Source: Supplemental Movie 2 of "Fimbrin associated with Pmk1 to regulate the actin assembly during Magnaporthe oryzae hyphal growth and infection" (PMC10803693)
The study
The authors work with the actin-bundling protein MoFim1 (fimbrin) and the kinase Pmk1, and use knockout strains, protein assays and live imaging of growing hyphae to ask whether and how the two are connected in organising actin during growth and infection.

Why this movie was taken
It shows MoFim1 in a strain lacking PMK1 (Δpmk1), to be compared with a matching movie of the wild type. MoFim1 is fused to GFP (green) and driven by its own promoter; green brightness shows where the fusion protein is. Nothing else is labelled. A single panel shows one living vegetative hypha, with its tip towards the right, filmed by high-resolution confocal time-lapse (Airyscan detector). There are 50 frames over about 1 min 33 s, roughly 1.9 s apart; the clock at top right is in min:s. Scale bar 2 µm, according to the caption.

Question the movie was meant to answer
Where is MoFim1-GFP found along the hypha and at its tip when PMK1 is missing, and does that distribution change over time?

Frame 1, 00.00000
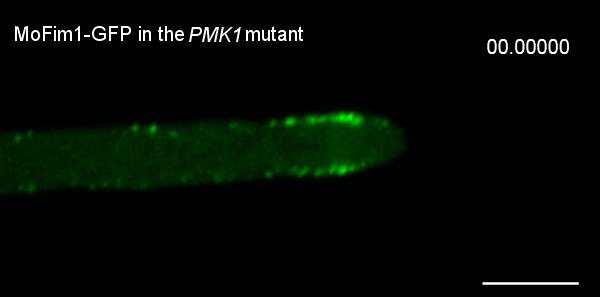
This vegetative hypha grows by delivering secretory vesicles to its apex, and it has to recover excess membrane and misplaced proteins just behind it. In filamentous fungi this recovery is done by a subapical collar of cortical actin patches, where branched actin forms around endocytic sites and fimbrin crosslinks the filaments so they can drive the membrane inward. Fimbrin stays in each patch for about 13 s in Aspergillus (PMC12422587), so a persistent collar must be constantly rebuilt as the tip advances. In wild-type rice blast fungus MoFim1 also sits on actin cables and at the Spitzenkörper, the vesicle supply centre just under the apex (PMC7098657). The experiment asks whether MoFim1 still finds and keeps these places without Pmk1, the MAP kinase required for appressorium formation and invasive growth.

At the start, MoFim1-GFP does assemble at the cortex without Pmk1. Dense, partly merged puncta line both flanks about 1 µm behind the tip, and a faint haze joins them across the hypha, as an optical section through a ring should show. A few weaker puncta on one flank reach onto the shoulder of the dome, but the extreme apex, where a Spitzenkörper would be, has only diffuse signal. Sparse, weaker patches continue along the older cortex, and a dim cytoplasmic pool, presumably unbound MoFim1, fills the interior; no cables stand out. Pmk1 is therefore not strictly required for MoFim1 to form a subapical collar, but one frame cannot show whether that collar is stable.

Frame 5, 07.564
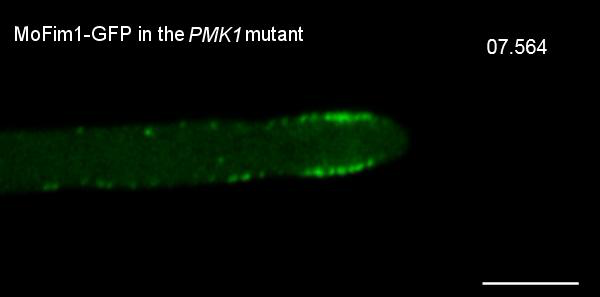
Without Pmk1, MoFim1 is still being exchanged within the collar: patches are lost and gained over seconds, while the collar as a whole persists. On one flank a bright punctum at the collar's rear fades over about six seconds. The weak puncta on the dome's shoulder, ahead of the bright band on that flank, are also nearly gone by 7.6 s, so MoFim1 can assemble on the dome but is not held there. Toward the tip on the opposite flank, a faint, thin cortical line brightens and then resolves into separate puncta. There the collar's front has gained MoFim1 by roughly 0.3–0.4 µm, more than the barely measurable advance of the apex, so new patch assembly probably explains this better than growth carrying old patches along.

The older cortex is active too, with weak patches appearing and fading and a small cluster strengthening behind the collar. A faint spot lies away from the cortical outline late in the interval; it could be an internalising patch or one on the hypha's near or far surface. The extreme apex still gathers no distinct MoFim1 spot.

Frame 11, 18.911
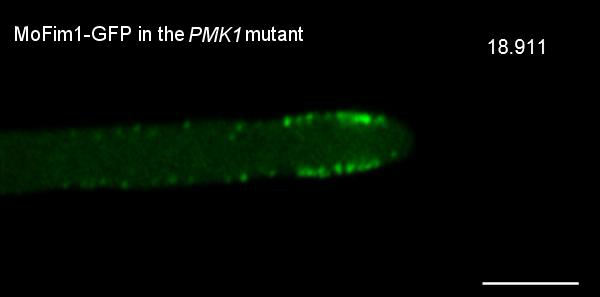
Without Pmk1, the hypha carries its MoFim1 collar forward on one flank as the tip grows, and it does so mainly by assembling new patches. The apex advances only about 0.1 µm in 11 seconds. On that flank, a bright patch at the collar's front strengthens by 11 s and then stays at nearly the same cortical position, while a dimmer patch builds ahead of it toward the tip by 19 s. The opposite flank is out of step: its front patches fade, so the bright edge falls back about 0.3 µm by 15 s, and it is refilled by 19 s. A separate faint punctum appears there on the dome, about 0.5 µm from the tip. Loss and refilling at a nearly fixed cortex support local actin-patch assembly, probably at new endocytic sites.

The collar's rear does not retreat: one patch there fades while a neighbour just behind it strengthens, so turnover has not yet trimmed the back. Along the older cortex, a strong patch is lost within about four seconds, whereas another just behind the collar lasts throughout, so patch lifetimes vary. The extreme apex still shows no distinct MoFim1 spot.

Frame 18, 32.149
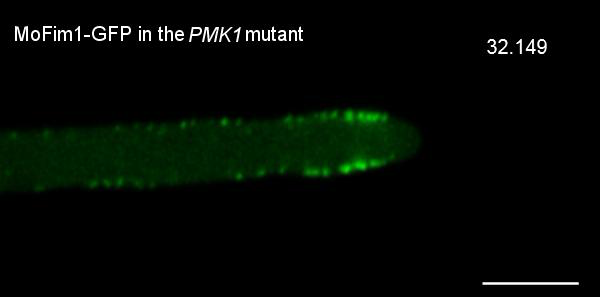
Without Pmk1, the hypha lets a MoFim1 patch form almost at the apex, but does not keep it. The dome punctum seen at 19 s is followed at 21 and 23 s by a spot progressively nearer the tip, about 0.3 µm from it, and this is gone by 26 s. It could be one patch moving along the membrane or short-lived neighbours in turn. A fainter one flickers on the other side of the dome at 28 s. These spots are small, off the growth axis and brief, so they look more like stray patches than a Spitzenkörper, and the extreme tip ends with only diffuse signal.

The collar meanwhile loses its rear and keeps its front on one flank: the bright rear patch persists to about 23 s and is lost by 26 s, leaving only weak puncta. On the opposite flank, MoFim1 strengthens in the forward group, whose puncta merge into a nearly continuous band, while the rear group persists. The apex advances only about 0.15 µm, so turnover is remodelling the two flanks separately.

The older cortex nearly empties of patches on one flank around 23 s, then regains several by 32 s; brief patch assembly there, perhaps at endocytic sites, does not depend on Pmk1. Slight focus change could exaggerate this dip.

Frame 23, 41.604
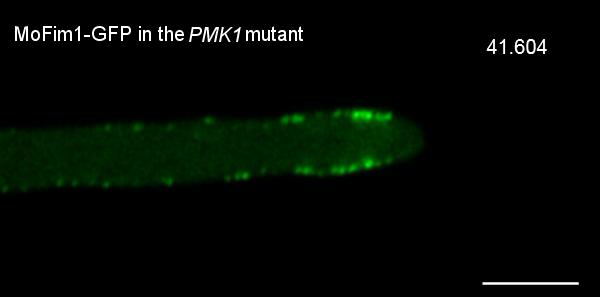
Without Pmk1, the hypha is redistributing MoFim1 within its collar rather than simply moving it forward. On one flank, patches are lost in the middle while the front remains a bright, partly merged cluster. A pair of puncta strengthens at the rear from about 36 s, so the zone that recently lost its bright patch can assemble patches again. The pair ends slightly farther back, through either short movement along the cortex or replacement by neighbours.

On the opposite flank, the forward band resolves into smaller puncta. Its brightest focus settles slightly nearer the tip by 36 s and stays there, while the rear group dims and partly recovers. The apex advances less than 0.1 µm, so patch turnover is remodelling the collar faster than growth requires.

The older cortex also gains and loses patches, but they remain sparser than in the collar. Preferential subapical recruitment, probably at endocytic sites, therefore persists without Pmk1, and the extreme tip still has no distinct spot.

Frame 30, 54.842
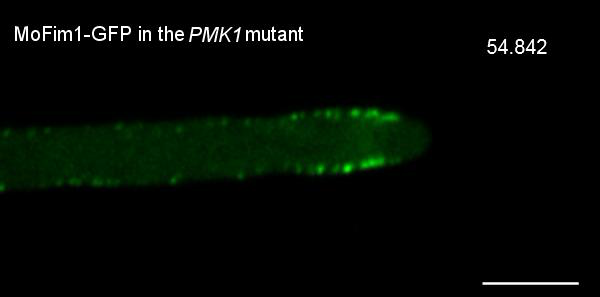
Without Pmk1, the hypha keeps its MoFim1 collar in step with the growing tip. The apex advances about 0.15 µm, and on one flank the collar's front moves by a similar amount. There, the rear pair noted earlier fades to a single spot by 45 s and is gone by 49 s, so its strengthening was transient. Separate puncta then fill the previously sparse middle, while the dense front breaks into discrete patches.

On the opposite flank, rear and front groups join into a chain by 45 s. The bright rear boundary then shifts forward by roughly 0.4 µm, leaving faint puncta behind, and MoFim1 strengthens in the forward band. Rear loss with continued forward assembly therefore probably keeps the collar close behind the tip.

The faint haze that has joined the flanks since the start grows slightly stronger from about 49 s, perhaps because more out-of-focus patches light the near or far surface, as expected of a ring. Older-cortex clusters still come and go within seconds, and the extreme apex gathers no distinct spot.

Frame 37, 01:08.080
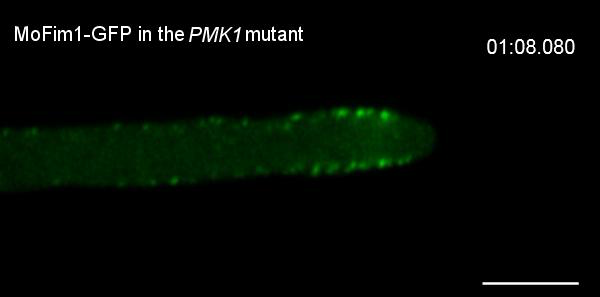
Without Pmk1, the hypha keeps its MoFim1 collar subapical, but for a few seconds it again assembles a patch inside the apical dome, the brightest there so far. A distinct MoFim1 punctum appears on the dome's flank about 1:00 and lies only about 0.25 µm from the tip at 1:02. By 1:04 just two faint spots remain, and they are almost gone by 1:08. This is probably a short-lived actin patch, perhaps at a stray endocytic site: it is compact and vanishes without recurring at the growth axis, unlike a lasting Spitzenkörper pool.

The collar's front follows the tip unevenly. On the dome-punctum side, it loses its foremost puncta, and the chain resolves into three bright clusters with a sparse zone behind. On the opposite flank, the bright rear focus fades by 1:04, the dense band dims and separates, and new puncta extend about 0.2–0.3 µm tipward. The apex itself advances only about 0.1 µm, so patch turnover again sets the collar's local edge. Haze between the flanks persists, still fitting a ring.

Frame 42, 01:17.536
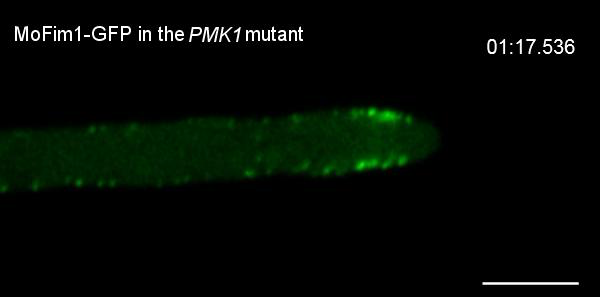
Without Pmk1, the hypha is concentrating MoFim1 toward the front of its collar on both flanks. On one flank, the foremost of the three earlier clusters brightens by 1:10 and briefly extends a little inward. It then broadens along the cortex by 1:16, while the rearmost cluster fades away. Several patches probably assemble side by side there; the inward extension could be patch internalisation, but a neighbour at a different depth would look similar. A separate punctum appears farther tipward from about 1:16.

On the opposite flank, puncta merge into a chain by 1:12, then MoFim1 strengthens in a short forward band as patches behind it weaken. That flank's leading edge gains no clear ground. The apex advances only about 0.1 µm, so local assembly and rear loss again outpace growth.

Behind the collar, a cortical cluster strengthens by 1:16 and faint spots appear away from the outline, perhaps patches on the near or far surface. The extreme apex still lacks a distinct spot.

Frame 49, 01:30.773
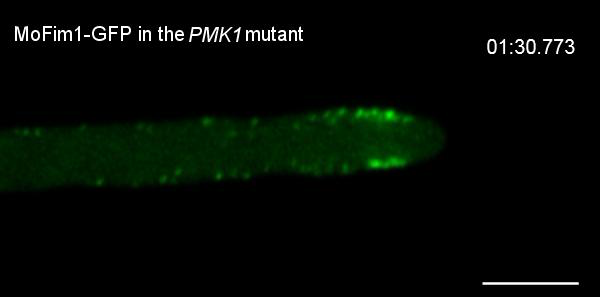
Without Pmk1, the hypha rebuilds its MoFim1 collar once more, and now both flanks end with their brightest signal nearer the tip. On one flank, two foci about 0.35 µm apart start equally bright and hold their cortical positions. The rear one leads until about 1:21 and then fades by 1:27, while the forward one stays bright and becomes the strongest, with a string of weaker puncta forming behind. The bright zone has thus moved forward by losing one fixed patch and keeping its neighbour, not by sliding.

The opposite flank spreads MoFim1 into a longer, dimmer chain by 1:23. It then keeps a compact bright band whose rear edge lies about 0.2 µm farther forward, with only dim puncta behind. Its front gains little, although the apex advances about 0.1 µm.

The cortical spot noted behind the collar is gone by 1:23, while other sparse patches appear. Faint puncta pass over the dome's shoulder between 1:23 and 1:27, but the extreme apex still has no distinct spot. Pmk1 is therefore not required for a dynamic subapical collar.

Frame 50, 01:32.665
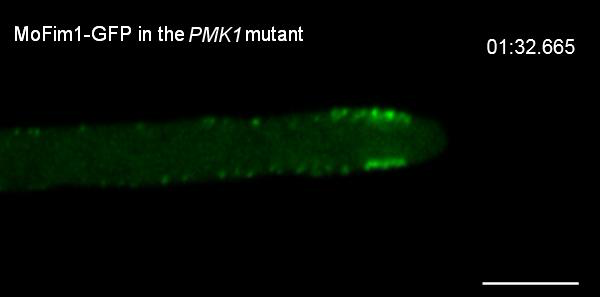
Without Pmk1, the hypha ends the movie with its MoFim1 collar intact and still being remodelled, though 1.9 s is too short to follow a full patch lifetime. On one flank, the compact forward band loses its beaded look and becomes an almost unbroken line of similar length, probably because neighbouring patches fill in until they cannot be resolved. On the opposite flank, the brightest focus stays in place near the front while a small cluster strengthens at the collar's rear, so patch assembly is not confined to the leading edge. Single-frame flicker could account for part of either change. The older cortex keeps only sparse, weaker patches.

The apex moves barely measurably and again carries only diffuse MoFim1. Across the movie, this hypha advances by about 0.85 µm while its patches are replaced repeatedly, so the collar's position outlasts its individual patches. The companion wild-type hypha has a similar collar about 1 µm behind the tip, but it also carries a MoFim1 spot or crescent just under its apex in most frames, where this hypha shows none that lasts. Pmk1 is thus dispensable for the collar, while the apical pool, probably the Spitzenkörper's, may depend on it; one hypha of each cannot prove that.

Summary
A growing hypha adds membrane at its apex and, in filamentous fungi, recovers excess through endocytic actin patches just behind it, where fimbrin crosslinks branched actin. In this Δpmk1 hypha, MoFim1-GFP forms such a subapical collar of cortical patches from the first frame, with sparse patches along the older cortex and a diffuse cytoplasmic pool. Over 93 s the apex advances about 0.85 µm (0.55 µm/min), and the front of the bright collar stays on average 0.85–0.95 µm behind it, swinging between about 0.6 and 1.2 µm as patches turn over. By 18.9 s new puncta appear ahead of a patch that holds its position. Between 23 and 49 s rear patches on one flank fade, reform and fade again. Small puncta enter the apical dome several times but last only seconds (frame 1, about 21 s, about 1:00). By 1:17.5 MoFim1 concentrates forward on both flanks, and at 1:32.7 one flank carries a compact, nearly continuous band. The collar therefore probably follows the tip by local assembly and disassembly, not by carrying old patches along.

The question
Without Pmk1, MoFim1-GFP lies mainly in a subapical cortical collar, with fewer, weaker patches farther back and diffuse cytoplasmic signal. The distribution changes through patch turnover, while the collar itself persists and keeps pace with the tip. The extreme apex never holds a lasting spot. The matching wild-type movie differs exactly there: its collar peaks at a similar distance, about 1 µm, and its patch pattern also changes within about 6 s, but MoFim1 gathers just under the apex in most frames (43 of 50, against 8 of 50 here, all brief dome puncta). In M. oryzae, MoFim1 is known to join actin at the Spitzenkörper, the vesicle supply centre (PMC7098657), so this pool is probably what is missing. The wild-type collar also stands out more against its cytoplasm (about 6–7 times, against 4–5 here). The movies thus suggest that Pmk1 is dispensable for the collar but favours the apical pool. They are one hypha each, in one plane, with actin unlabelled, so they cannot show how Pmk1 acts.

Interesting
1. The missing apical pool separates two MoFim1 sites: endocytic patches form without Pmk1, while the probable Spitzenkörper site stays empty. In Aspergillus, fimbrin is in patches but absent from the Spitzenkörper (PMC12422587), so the apical site may be a separately regulated addition in this fungus. Yet this hypha still grows at nearly the wild-type pace (0.55 against 0.62 µm/min). Confidence is moderate. Many hyphae of each strain with Lifeact and FM4-64 would show whether the Spitzenkörper itself is lost or only its MoFim1.

2. The two flanks remodel out of step: by 15 s one front has fallen back while the other advances, and at 1:32.7 one has a compact band and the other a longer, beaded chain. Patch assembly may be controlled locally, perhaps by where secretion delivers membrane. I am moderately sure, since a single plane samples little of the ring. Fast volumetric imaging with an exocyst marker would test it.

3. Puncta in the dome appear repeatedly but vanish within about 4–8 s, and around 19–23 s successive positions approach the tip. The apex may end patch assembly quickly, or one patch may move along the membrane. Confidence is low to moderate, because they are faint and few. Co-imaging an endocytic coat protein, with lifetimes compared inside and outside the dome and in wild type, would help.

